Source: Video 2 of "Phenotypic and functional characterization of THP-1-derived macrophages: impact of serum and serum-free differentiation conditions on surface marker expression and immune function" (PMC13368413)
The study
The authors turn the human monocytic leukaemia line THP-1 into macrophage-like cells with PMA, using different doses, timings and media (with or without serum), and compare their markers and functions, including their response to NM-401, a rigid multi-walled carbon nanotube material.

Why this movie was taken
It is part of the live imaging of cells with particles. NM-401 was dried onto a well, PMA-differentiated cells were seeded on top and left 1 h to adhere, then imaged overnight at 37 °C and 5% CO2. Single panel, transmitted light (633 nm laser, ×20 objective), no fluorescent marker; NM-401 appears black. The clock reads 15:03 to 17:45, taken as hours:minutes, about 1 min per frame. Scale bar 10 µm. Which PMA regimen and medium were used is not stated.

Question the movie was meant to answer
How do the macrophages behave around NM-401 particles, and around each other, over time?

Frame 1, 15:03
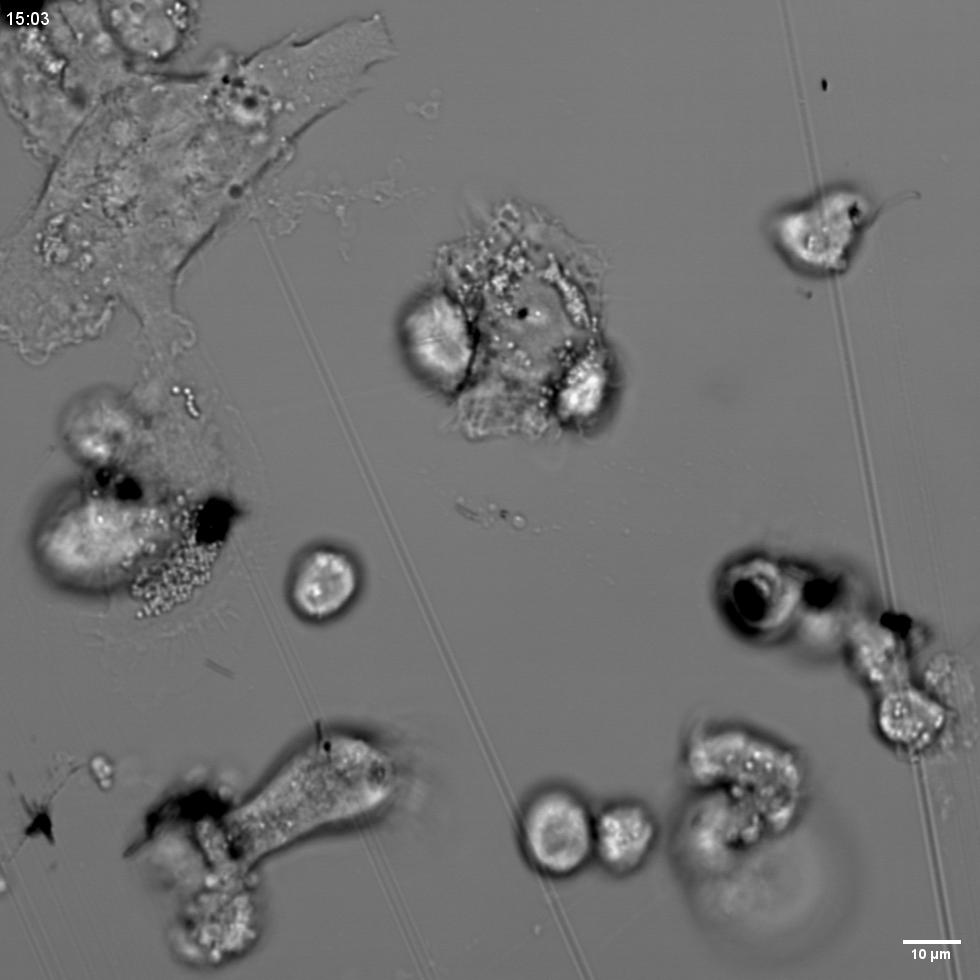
The cells are THP-1 monocytic leukaemia cells that PMA, by activating protein kinase C, has pushed toward a macrophage-like state: they largely stop dividing, adhere, spread on actin-rich lamellae and become phagocytic. Such cells normally wrap a particle in membrane and deliver it to lysosomes. NM-401 tests that machinery, because rigid nanotubes resist digestion and, in other macrophage studies, long ones can stall engulfment or damage lysosomes. The movie probes how the cells handle this material, and each other.

The population is already mixed in state. At the upper left, cells are thinly spread with ruffled margins, while others remain round and weakly spread, so adhesion and probably differentiation are uneven. Several cells hold or touch black NM-401 agglomerates, and an elongated cell at the lower left abuts a large one; a single transmitted-light plane cannot separate internalised from surface-bound material. In the close-up, a flat, granular macrophage carries a small black inclusion, probably NM-401, and lies against two rounded, bright cells. Its edge follows the larger one closely, which could be simple contact, or early engulfment if that neighbour is dying. At the lower right, a cell bears a pale, balloon-like swelling suggesting membrane failure, though its cause is unknown.

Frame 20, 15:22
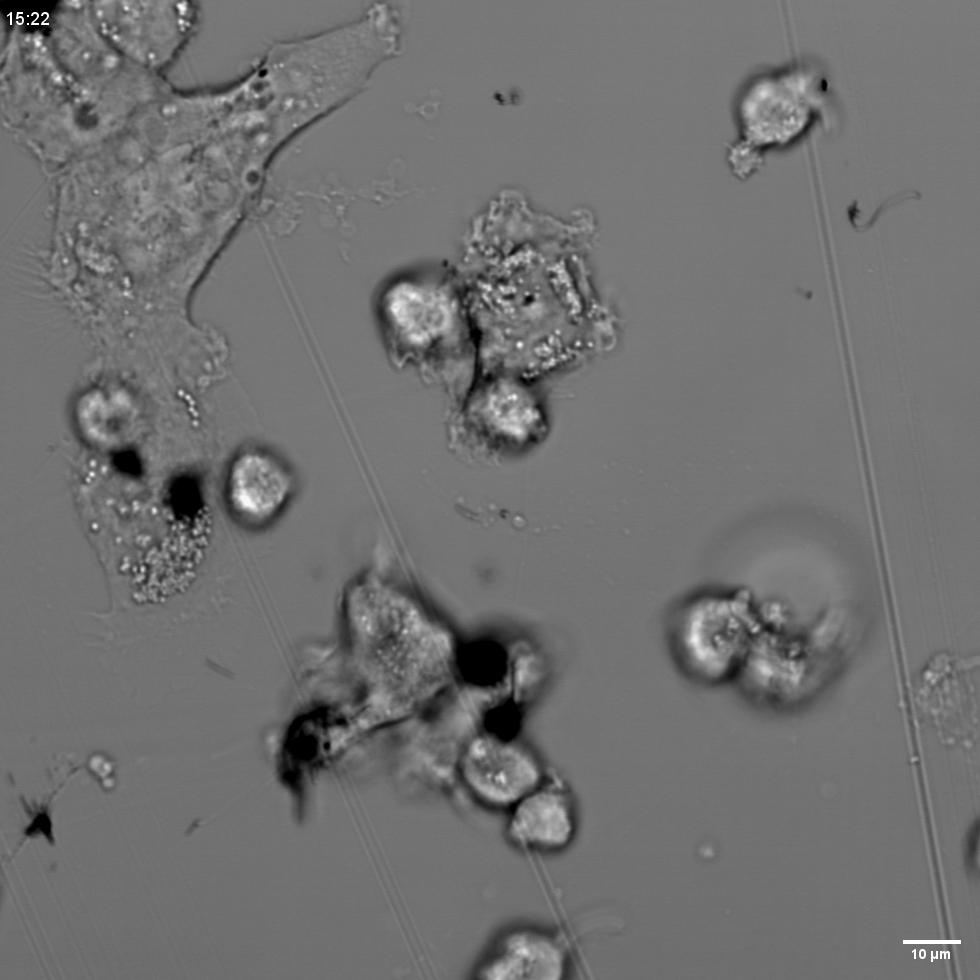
Rounded cells prove to be the mobile fraction, and some haul NM-401 with them. The cell loaded with two agglomerates crawls about 50 µm in 19 min with both still attached, so its grip withstands fast, probably amoeboid, actomyosin-driven movement. Meanwhile the elongated cell throws out long protrusions, drags its large agglomerate along and meets this cell; two small round cells then join, leaving a cluster around the black material. Chance collision, shared adhesion to the particles or chemoattraction could each explain this.

Contact does not guarantee capture. The upper-right cell crawls away from its curved fibre and reaches another black particle, and a large cell lying over the left spread macrophage departs by 15:16 while the black bodies stay behind. Spread cells stay largely anchored, though the upper-left one withdraws its lower-left margin, leaving thin retraction fibres.

Engulfment of the central macrophage's neighbours looks unlikely. The smaller one slides around it, and when the larger one shifts off, a thin dark rod about 15 µm long stays on the macrophage. This could be an NM-401 bundle, since the tubes average 4 µm but align into larger structures (PMC6669589), or a membrane fold. The ballooned cell keeps travelling and reshaping, so its swelling need not mean membrane failure, unless a live partner is carrying a dying cell.

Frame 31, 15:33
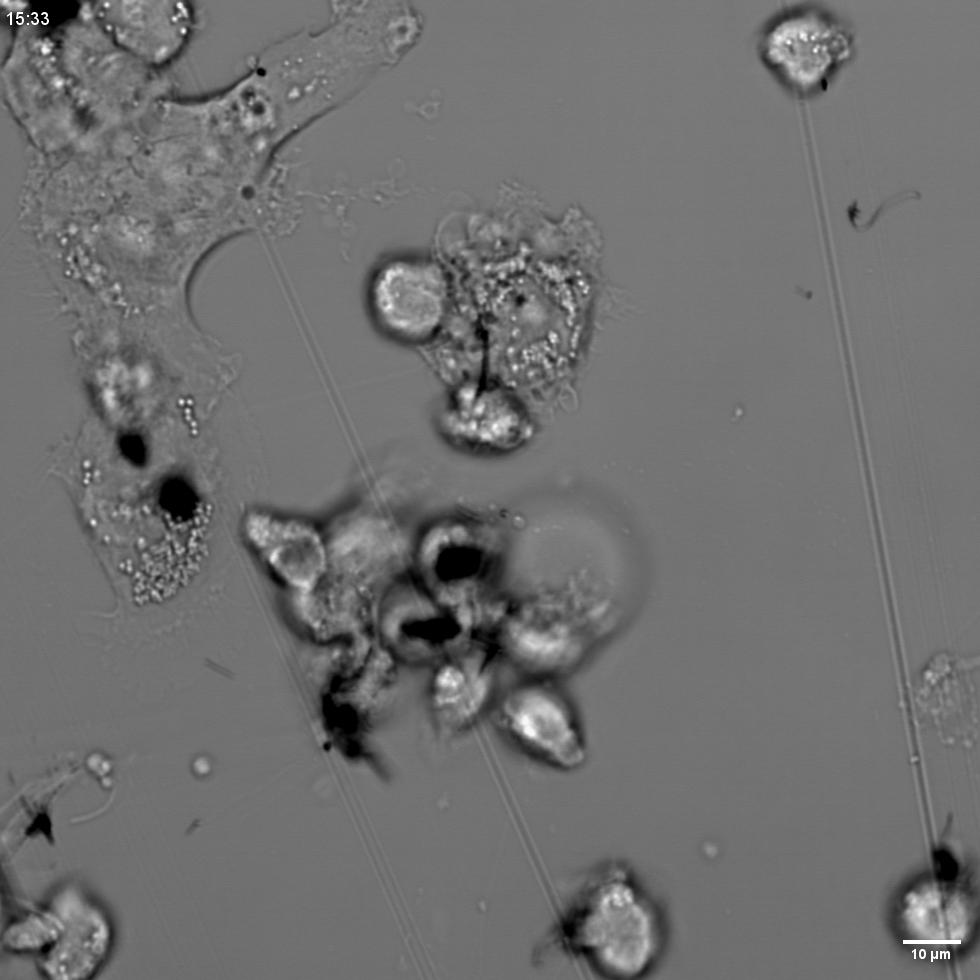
The NM-401 cluster is now recruiting cells from several sides, which makes attraction more likely than chance, though one cluster cannot prove it. The round cell beside the particle-bearing spread macrophage stretches out and joins one flank. The ballooned cell crawls nearly 40 µm to the opposite flank with its swelling still intact behind it, further evidence that the moving partner is alive. Chemoattractants from particle-engaged or injured cells could guide them.

Inside the cluster, a cell body closes around the upper agglomerate within minutes, and a second rim later encircles the lower one, which is reoriented as it is pulled. This fits actin-driven phagocytic wrapping, but one plane cannot show whether either cup has sealed. A fibre spanning the two agglomerates may make cells compete for the same material. The elongated cell's own agglomerate is drawn several micrometres inward.

The upper-right cell leaves its particle, then touches it again without moving it: contact still does not ensure uptake.

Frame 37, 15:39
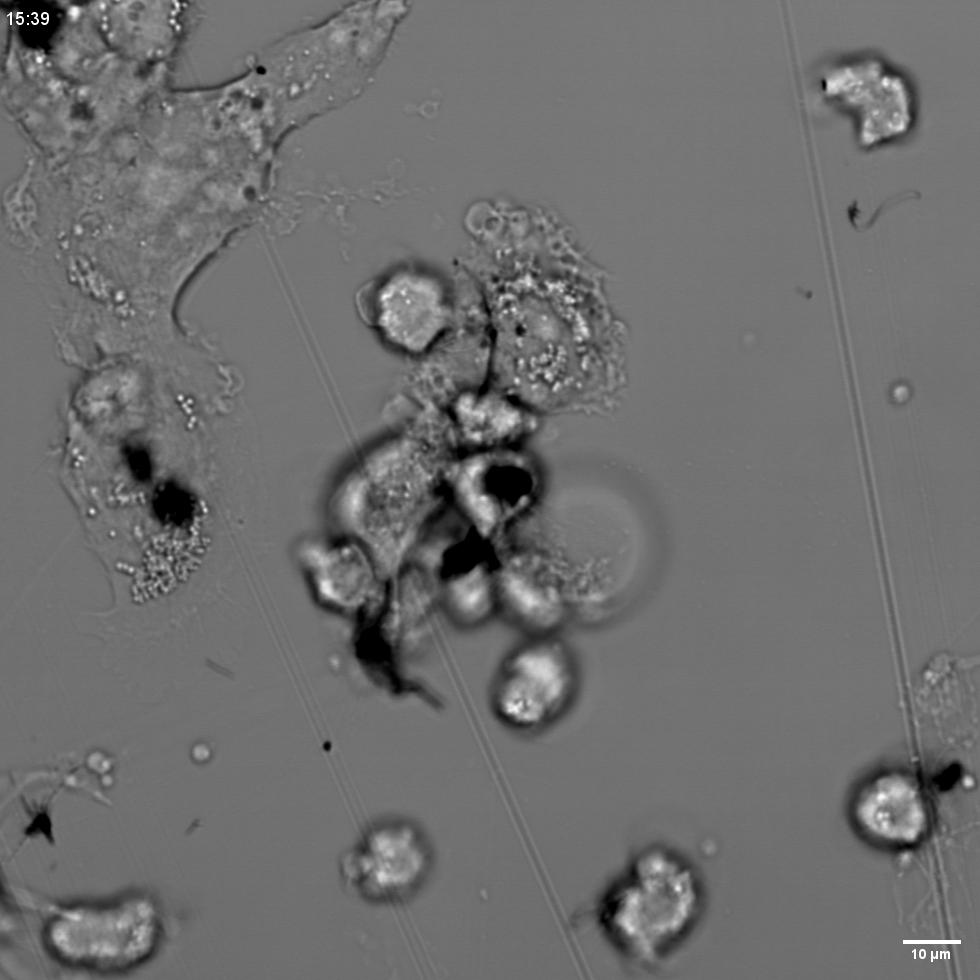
The cluster now travels as a unit, apparently pulled by the elongated cell, which sends ruffled protrusions toward the central macrophage and, within about 3 min, reaches the round cell and lamella beside it. Its body and trailing agglomerate follow by about 10 µm, as expected if actin-driven protrusion and myosin contraction transmit force through cell contacts and perhaps linking fibres. The other agglomerates and the ballooned cell move too, so who supplies the force is uncertain.

The two wrapping attempts diverge. The upper agglomerate stays surrounded by one cell body while displaced some 16 µm, consistent with stable uptake. The lower one loses its encircling rim and ends against a round cell's margin, so my second cup was probably incomplete, or only neighbouring membranes.

Recruitment is not retention: one small cell crawls about 30 µm away without visible NM-401, while another leaves, touches the cluster again at 15:35 and stands just outside it by 15:39. This weakens simple attraction. At the lower right, a cell hauls its agglomerate some 15 µm, whereas the upper-right cell pivots around an unmoved particle.

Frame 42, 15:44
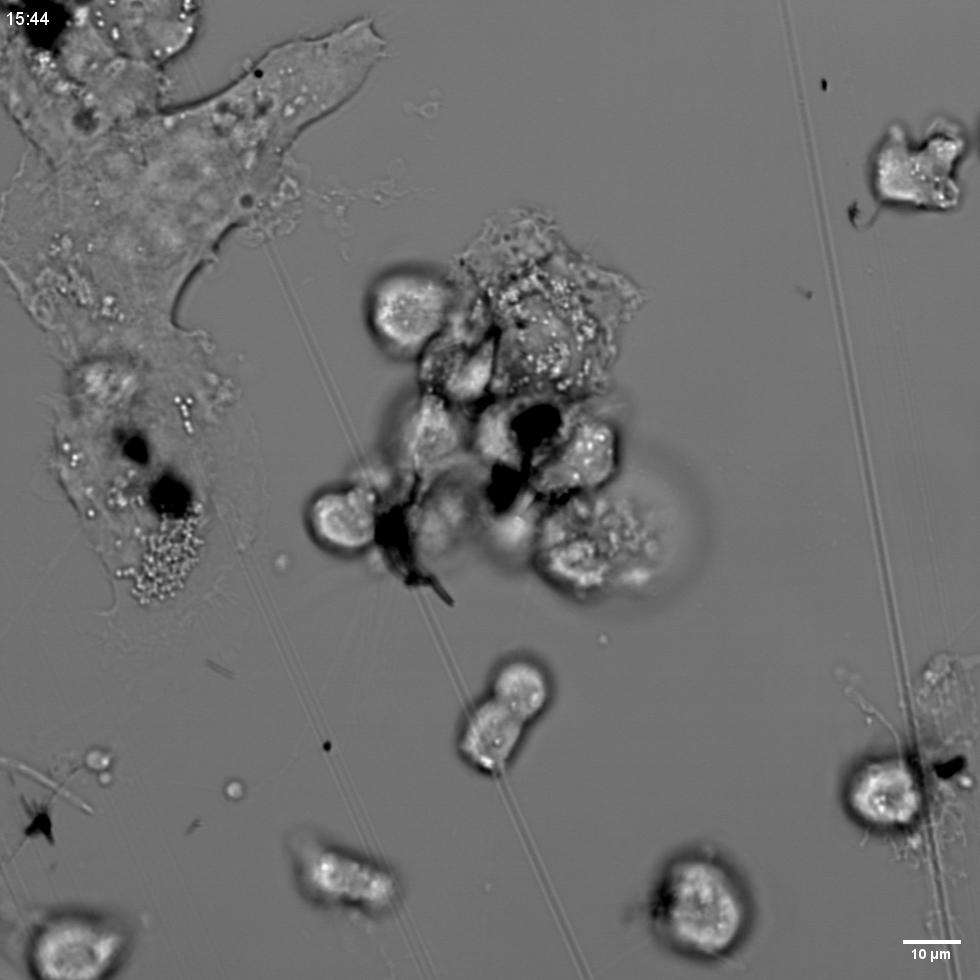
The cluster is contracting onto the central macrophage. The elongated cell's body shortens and shifts forward, and its trailing agglomerate follows by about 19 µm, slowly at first and fastest in the last minute. This resembles myosin-driven rear retraction after the front has gripped, and strengthens the case that this cell supplies much of the force. A round cell at the front slides up the macrophage's flank, while the macrophage throws out a ruffle on its opposite side.

My reading of stable uptake now looks wrong: the body encircling the upper agglomerate opens within a minute, and a granular cell then emerges beside the particle. The two agglomerates stay joined by a black bridge as they move 11–13 µm, so linked material may be preventing closure.

Below the cluster, a small cell becomes dumbbell-shaped in about 3 min. Because it first extended a protrusion, its contents are probably flowing through a constricted waist, though division cannot be excluded. The upper-right cell abandons its particle and returns to the curved fibre it left earlier, so contacts remain reversible.

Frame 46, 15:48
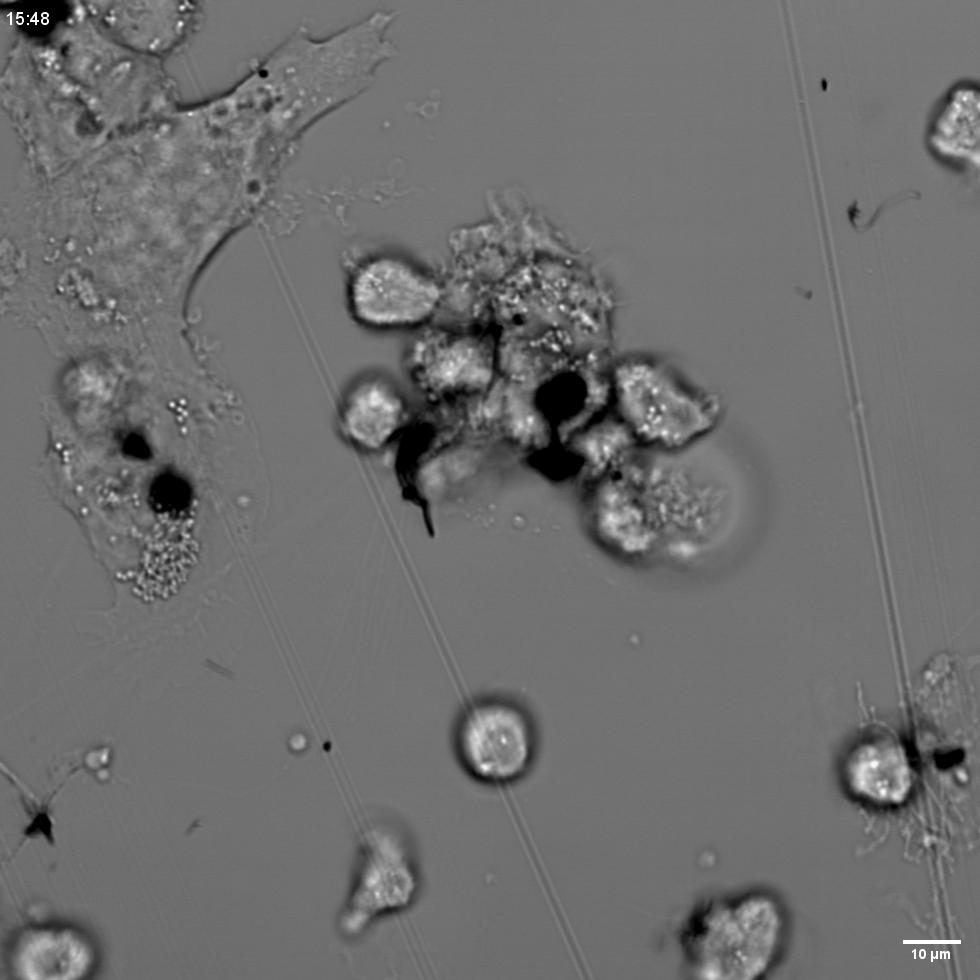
The NM-401 cluster keeps contracting onto the central macrophage. A strand joining the trailing agglomerate to the cell mass shortens, and the agglomerate moves about 14 µm, fastest around 15:46–15:47, as myosin-driven retraction would predict. Its attached round cell travels with it, leaving membrane tethers or matrix adhesion as possible links.

The upper agglomerate regains a curved membrane rim just as the granular cell beside it pulls away by about 16 µm. The dark bridge still passes through a gap to the lower agglomerate outside, supporting an open cup obstructed by linked material, although the rim's owner is unclear. The pair pivots while moving 6–10 µm, so pulling is probably uneven.

Below, the dumbbell-shaped cell rounds up into one body within 4 min, arguing strongly against division and for reversible cortical constriction. The upper-right cell again abandons its curved fibre, whereas the lower-right cell retains its agglomerate: retention varies between cells.

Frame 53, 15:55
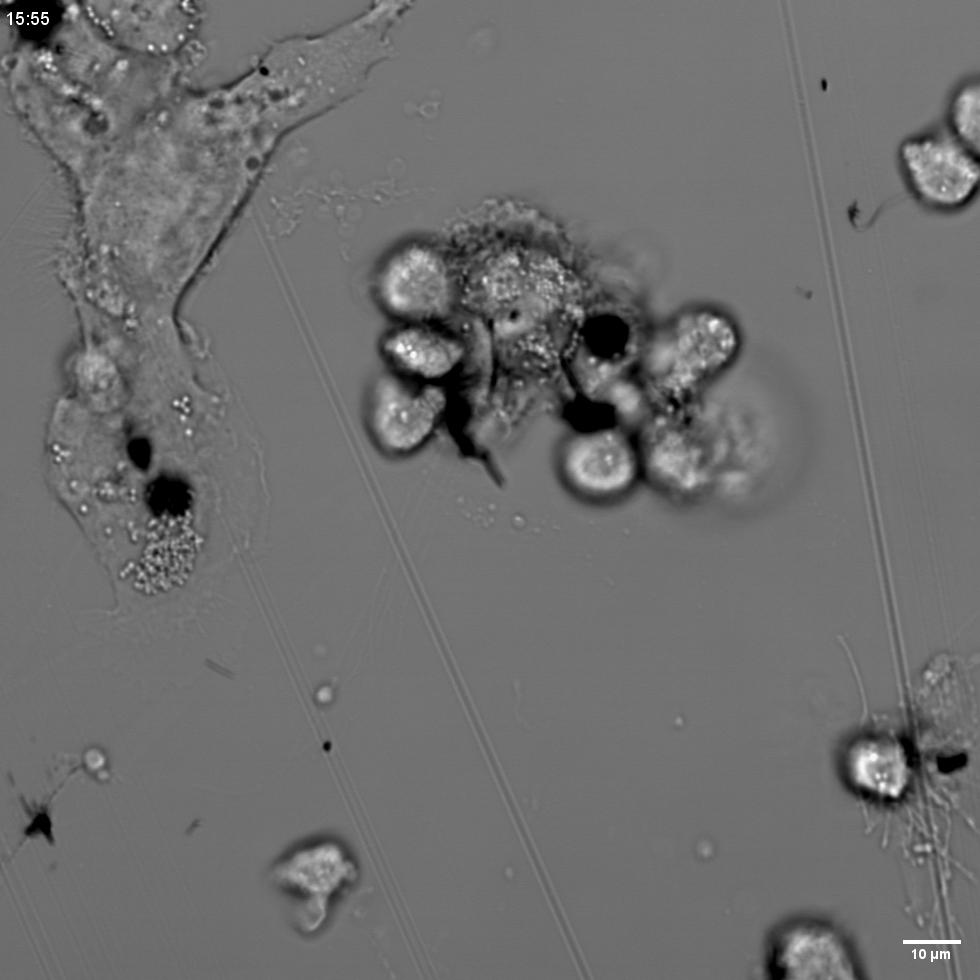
The upper agglomerate may now be properly wrapped. By 15:53 a rounded, granular cell body surrounds it on all sides and carries it about 12 µm, while the dark bridge to the lower agglomerate runs along this cell's border with the central macrophage. That weakens my suggestion that linked material keeps the cup open, though the rim blurs again by 15:55 and closure remains unproven. The macrophage itself draws its forked, briefly blebbing ruffle into a compact rim, probably as cortical myosin tension outweighs actin protrusion.

Not every arrival is recruitment. The round cell below jumps about 33 µm between 15:49 and 15:50, too fast for typical amoeboid crawling, and stays spherical. It was probably weakly attached and carried by fluid or pulled by a tether; it then approaches slowly and settles against the lower agglomerate.

The lower-right cell stops where it had been hauling its agglomerate: its body barely moves after about 15:50. Thin processes fan out around it, and one about 14 µm long has grown over glass it never covered, so not all are retraction fibres. Tight anchorage or early injury could halt it.

The upper-left spread cell retracts its left margin, leaving retraction fibres, while its opposite tip advances, suggesting polarised migration.

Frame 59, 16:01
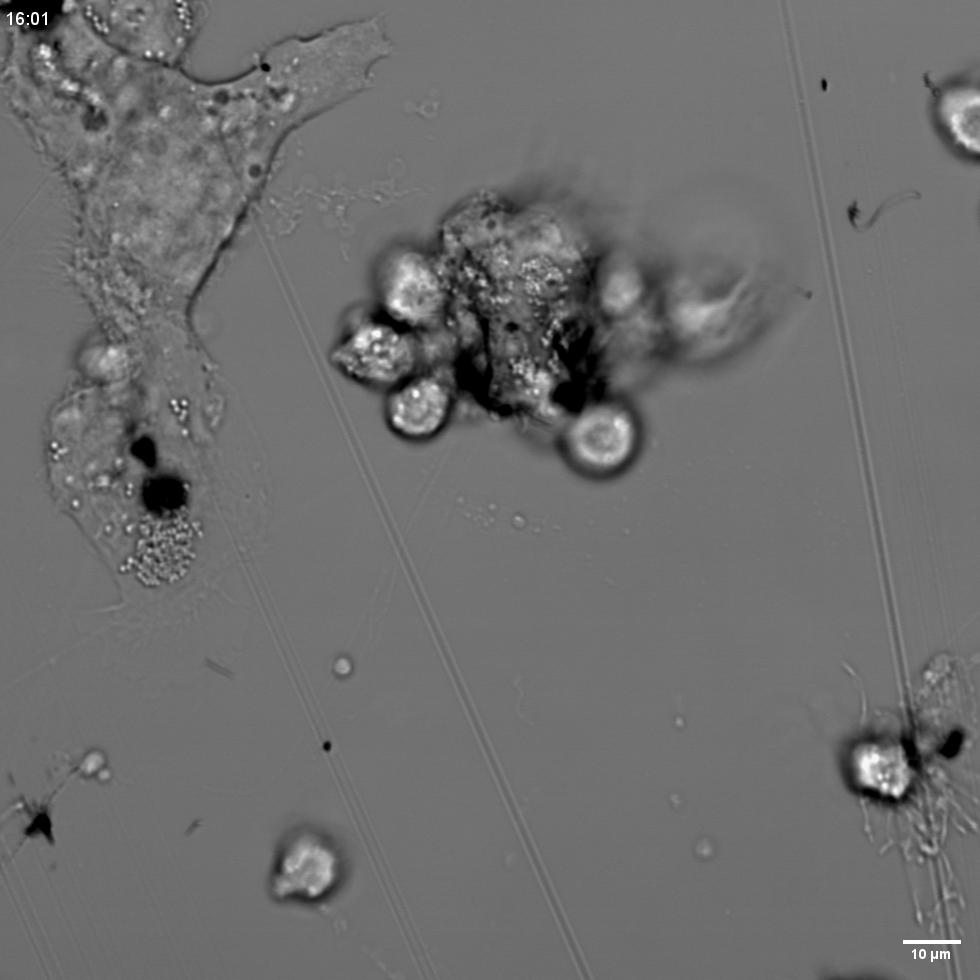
The cluster is becoming three-dimensional. Several cells blur while the spread cells outside stay sharp, so they are probably climbing or being lifted off the glass as cell–cell and cell–particle pulling outweighs adhesion. The ballooned cell and its partner separate from the cluster by 15:57, then turn back and reconnect around 16:00, now well out of focus. Their return again suggests attraction, although an unseen tether could also pull them.

From 15:56 to 15:59 a granular rim encircles the upper agglomerate, the best evidence yet for wrapping. By 16:01 the rim is lost and ragged dark material lies against the central macrophage, so lifting and reopening both remain possible. The macrophage throws up a tall ruffle, then folds it back, while the trailing agglomerate's free tail swings inward.

Below, the small cell repeatedly constricts, rounds and points with little net travel. The upper-left cell's tip has shortened and broadened, which weakens my claim of polarised migration.

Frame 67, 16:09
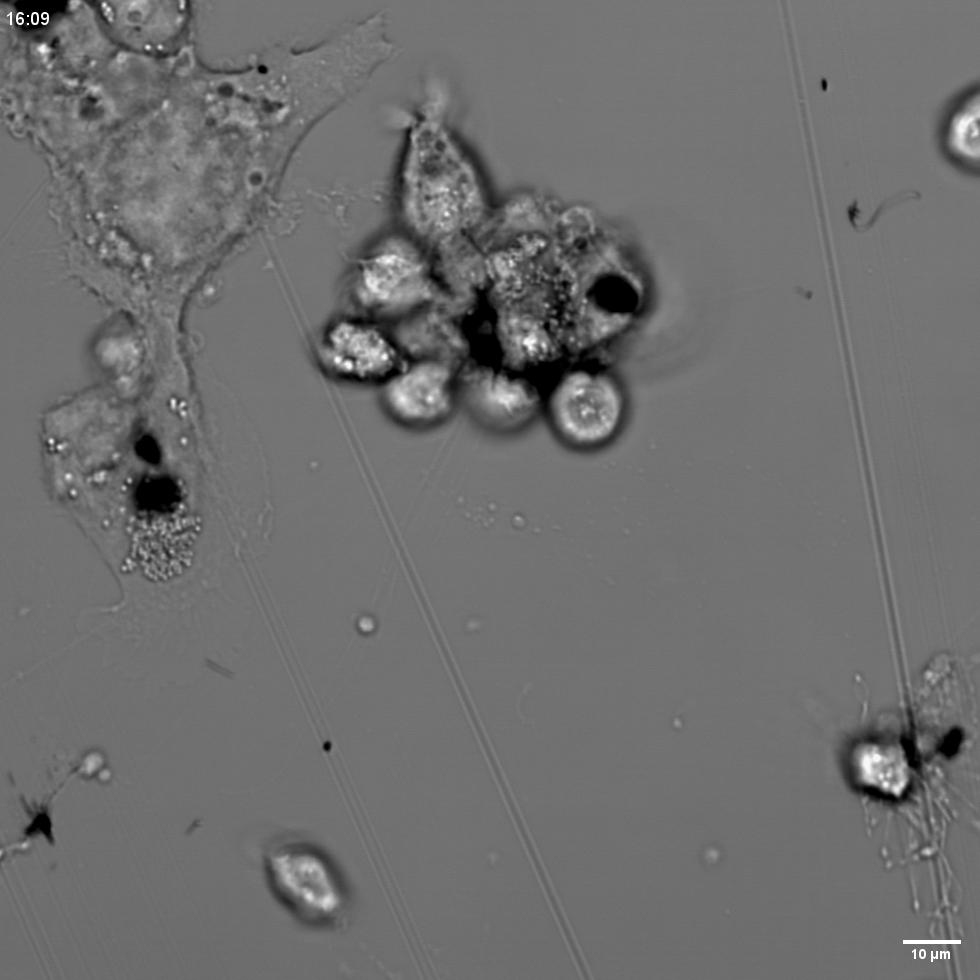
The cluster settles back toward the glass and, as it does, shows the strongest sign yet of NM-401 uptake. The dark material on its outer flank, probably the upper agglomerate, gains a granular border by 16:05 and by 16:08 lies inside a cell with a sharp, ruffled rim. It now sits about 20 µm from the lower agglomerate, up from 8, so their bridge has probably stretched or broken. This favours lifting over cup reopening at 16:01, though sealing remains unproven.

The ballooned pair is drawn inward and no longer distinct by 16:05. Meanwhile a cell of uncertain identity pushes out from the cluster's upper edge and becomes pear-shaped, with a ruffling tip and its rear still attached. Actin-driven protrusion thus pulls against cluster adhesion. Another round cell appears between the agglomerates, probably from another level.

Below, the solitary cell ruffles, becomes dumbbell-shaped at 16:08 and is a single oval a minute later, another reversible constriction. Outside the cluster, the particle-bearing spread macrophage has drawn its two black bodies from about 16 µm apart at 15:03 to 8 µm now, as expected if motors carry separate phagosomes toward the cell centre. The lower-right cell keeps its NM-401 but has not moved for about 15 min.

